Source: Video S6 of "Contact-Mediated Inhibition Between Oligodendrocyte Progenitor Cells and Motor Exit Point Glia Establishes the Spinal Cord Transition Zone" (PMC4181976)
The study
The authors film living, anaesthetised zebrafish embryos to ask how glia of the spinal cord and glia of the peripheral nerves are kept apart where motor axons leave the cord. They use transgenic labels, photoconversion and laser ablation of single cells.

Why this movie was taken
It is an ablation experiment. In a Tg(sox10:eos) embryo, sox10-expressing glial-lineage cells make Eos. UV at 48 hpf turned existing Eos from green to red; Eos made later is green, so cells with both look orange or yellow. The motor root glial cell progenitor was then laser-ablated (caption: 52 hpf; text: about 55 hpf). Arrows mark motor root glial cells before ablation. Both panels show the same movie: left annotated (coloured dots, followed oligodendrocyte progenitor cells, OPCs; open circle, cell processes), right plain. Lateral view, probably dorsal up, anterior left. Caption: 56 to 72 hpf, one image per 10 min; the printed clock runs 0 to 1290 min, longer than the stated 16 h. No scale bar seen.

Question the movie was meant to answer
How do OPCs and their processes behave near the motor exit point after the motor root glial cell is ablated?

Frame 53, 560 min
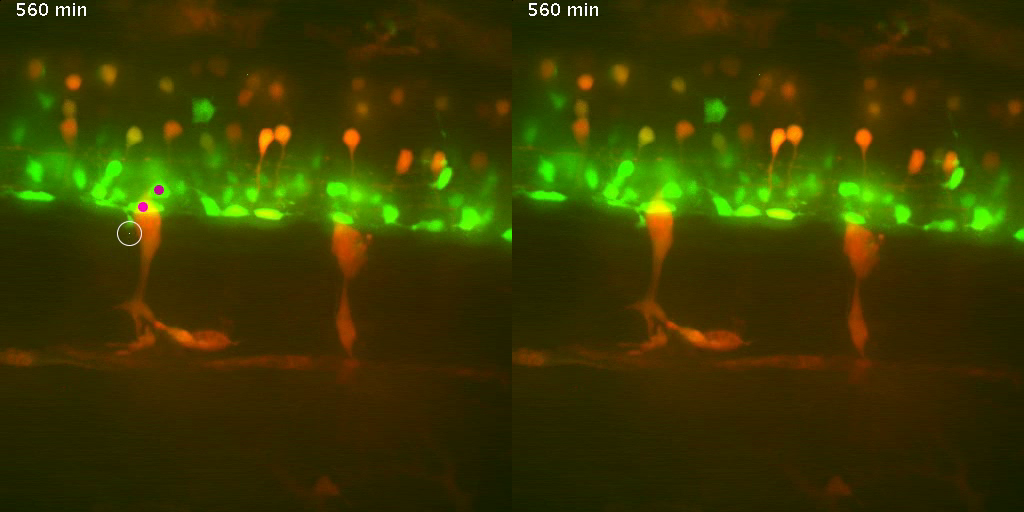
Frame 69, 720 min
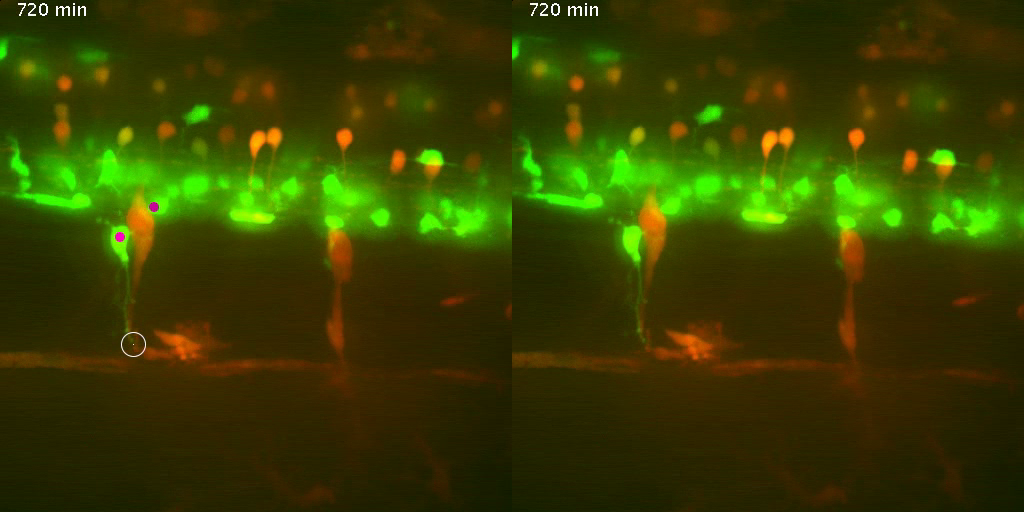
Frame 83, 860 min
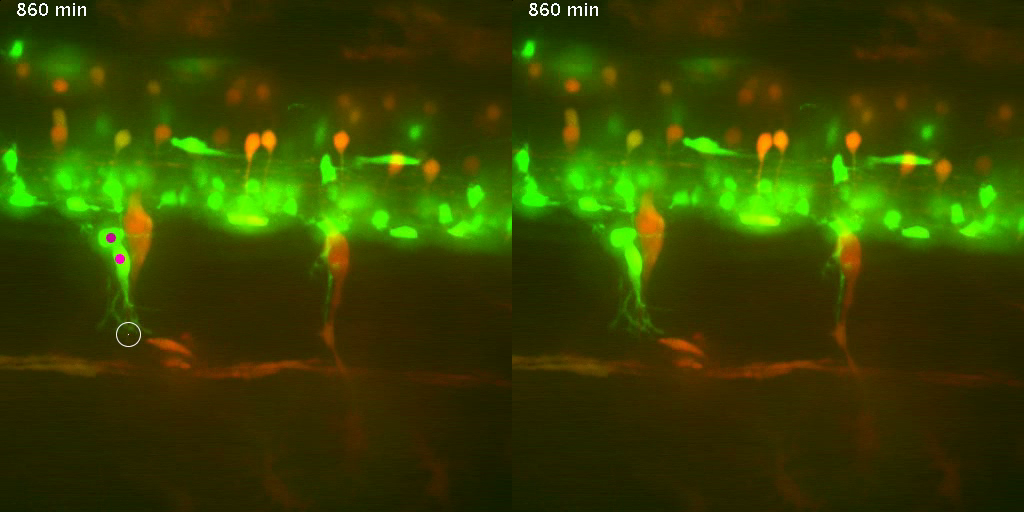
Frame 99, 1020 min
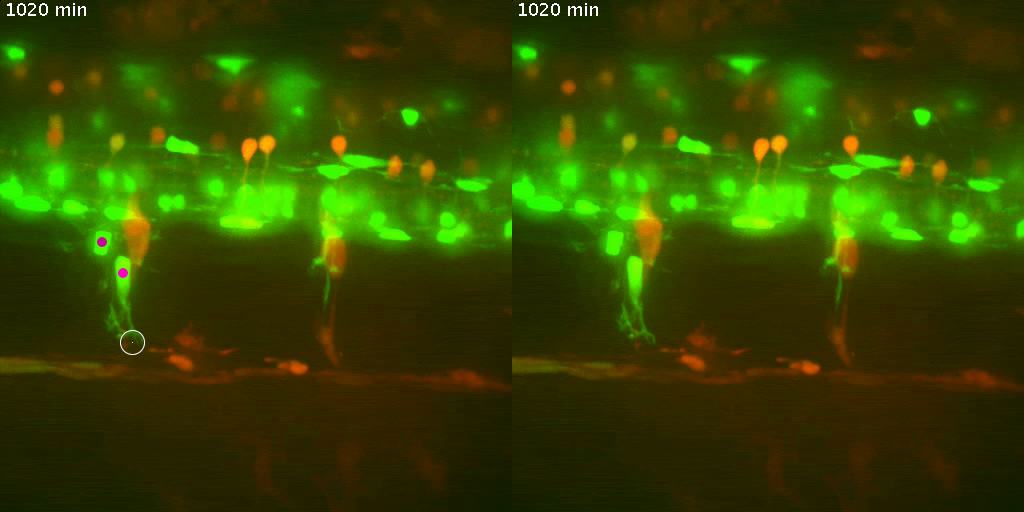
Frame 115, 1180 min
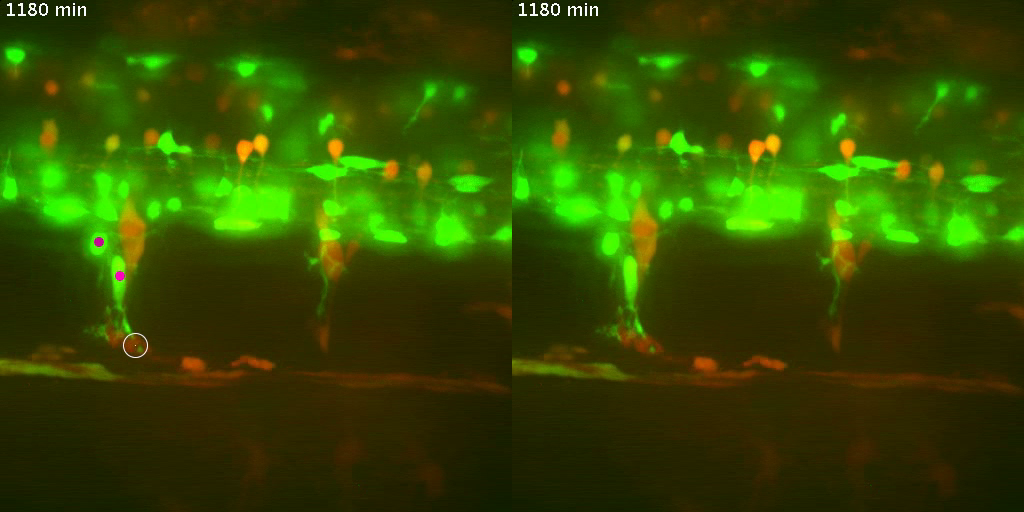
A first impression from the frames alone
A compact new-Eos cell sits as a lasting cap on the posterior exit point, where no body escapes. Seen: from about 500-560 min a small, bright, lens-shaped cell lies directly on top of the posterior ganglion. It stays there to 1290 min while OPCs around it move. Thin processes drape over the ganglion below it, and one runs down the root. At the anterior exit, the comparable flattened cell on the ganglion's top at 450-590 min did not stay, and an OPC exited there. Inference: this cell may plug the posterior exit and be the source of the descending process. It could be a sessile OPC or a replacement root glial cell still partly in the cord. This would explain the difference between roots differently from chance or delay.

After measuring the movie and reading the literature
A lingering glial cell at a nerve exit
At one of two nerve exits filmed after guard cells were removed, a bright glial cell body sat over the exit for about 12 hours with thin processes outside, but at the other exit the cell sitting in the same place was the one that left, so sitting there is no evidence of a plug.

Not testable here: what kind of cell this is, how deep it lies, and whether removing it would free others. What follows rests on two roots of one embryo.

Motor axons leave the zebrafish cord through exit points that OPC bodies normally do not cross. The first reader saw a compact new-Eos cell on the posterior exit, where no body escaped, and suggested a plug.

The cell is real. It slides in along the ventral cord edge and is over the ganglion tip by about 550-560 min. A body is there in every later frame to 1290 min. From about 700 min processes grow down the front of the ganglion and onto the root, joined by a green ridge to the cap, and persist. No bright body appears below the cord in 18 of 18 sampled frames, while a similar count at the anterior root detects the known exit. Other bright material overlaps the cap in frames 78-99, so one continuous cell is not proven.

The plug reading fails on its own comparison. The flattened anterior cell did not move aside to let another out. It was the cell that left: the authors' dot stays on it from frame 43 and is outside with it at frame 61, and green drains from the ganglion top as it fills the space beside it. Nor is the posterior cell unusually still; the one neighbour measured was slightly steadier.

The position is ordinary. In Video S1, unablated, an OPC sits on the ganglion tip and later leaves along the cord; Fig 1B shows the same. Fig 9A shows a body kept in the cord with a process out after ablation, and Fig 8C counts nerves with no escaped glia. The Fig 8A ablated panel contains a similar body, uncommented.

The best reading is an OPC sampling from the exit whose soma had not left when filming ended. Three measurements sit less well with simple delay or OPC identity. It stayed about 730 min, against about 180 min for the anterior occupant. Processes were out about 590 min, against about 240 min before the anterior exit. Red at the cap was 128 against 75 at the neighbour, perhaps ganglion overlap. Brightness cannot separate OPCs from root glia.

The nearest published work is the source paper itself. What is left is one root with a long-staying body and long-lasting processes despite no visible root glia; the paper reasons that bodies should follow if root glia were only a barrier. A dim surviving or replacement root glial cell is not excluded. Olig2 and foxd3 reporters with z-stacks would decide.

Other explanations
Plug, about 8%. For: a body is present and none exits at 1 root. Against: at 1 of 1 comparison root the occupant was the escaper; S1 occupants are transient. The needed test, removing the cap, cannot be run.
Replacement or partly emerged MEP glial cell, about 12%. For: Fig 8C reads about 15% of ablated nerves with motor root glia; the process lies along the root; cap colour differs from the neighbour. Against: MEP glia squeeze through and reside below; no soma below the cord in 18 of 18 sampled frames. Needs foxd3 and olig2 reporters.
Sensory-associated oligodendrocyte-lineage cell, or a cell that only overlaps the exit in projection, about 10%. For: it sits on the ganglion and processes drape it; no z data. Against: published sensory-associated cells migrate dorsally to the DREZ.
A succession of cells instead of one: allowed by the overlap at frames 78-99; compatible with any of the above.

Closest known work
Nearest: PMC4181976 (source, opened): same cell type, position and process sampling, with and without ablation. What is left as new: one root where a body stays over the exit about 730 min with processes out about 590 min and no visible root glia.
PMC6190867 (review, opened at passages): OPCs retract on contact with MEP glia and bodies invade when these are absent; no capping cell in passages read.
PMC7886336 (opened at passages): MEP glia come from lateral floor plate and express far less olig2 reporter than OPCs; gives the deciding marker.
PMC9207214 (opened at passages): sox10+ oligodendrocyte-lineage cells settled on DRG axons; similar settled behaviour, different site.
PMC10562931 (review, opened at passages): no OPC cap in passages read.
PMC2837368: tried, not in the open collection, so an earlier description there is not excluded.

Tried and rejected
Whole-frame phase correlation gave about 24 px of drift over the movie, so positions were measured relative to the tracked ganglion. Brightness in S3 to separate MEP glia from OPCs: glia 200-249 against cells 250-252, too near saturation to decide. Dim pre-ablation green at the posterior root is visible by eye in frames 1-20 and gone at frame 21, but the numeric comparison was spoilt by the arrow overlay and the display change; ablation at this root is therefore likely, supported by the authors' arrow, but not measured. Not run: cap removal, z-tracing and markers (impossible from this movie); stillness of more than one neighbour.

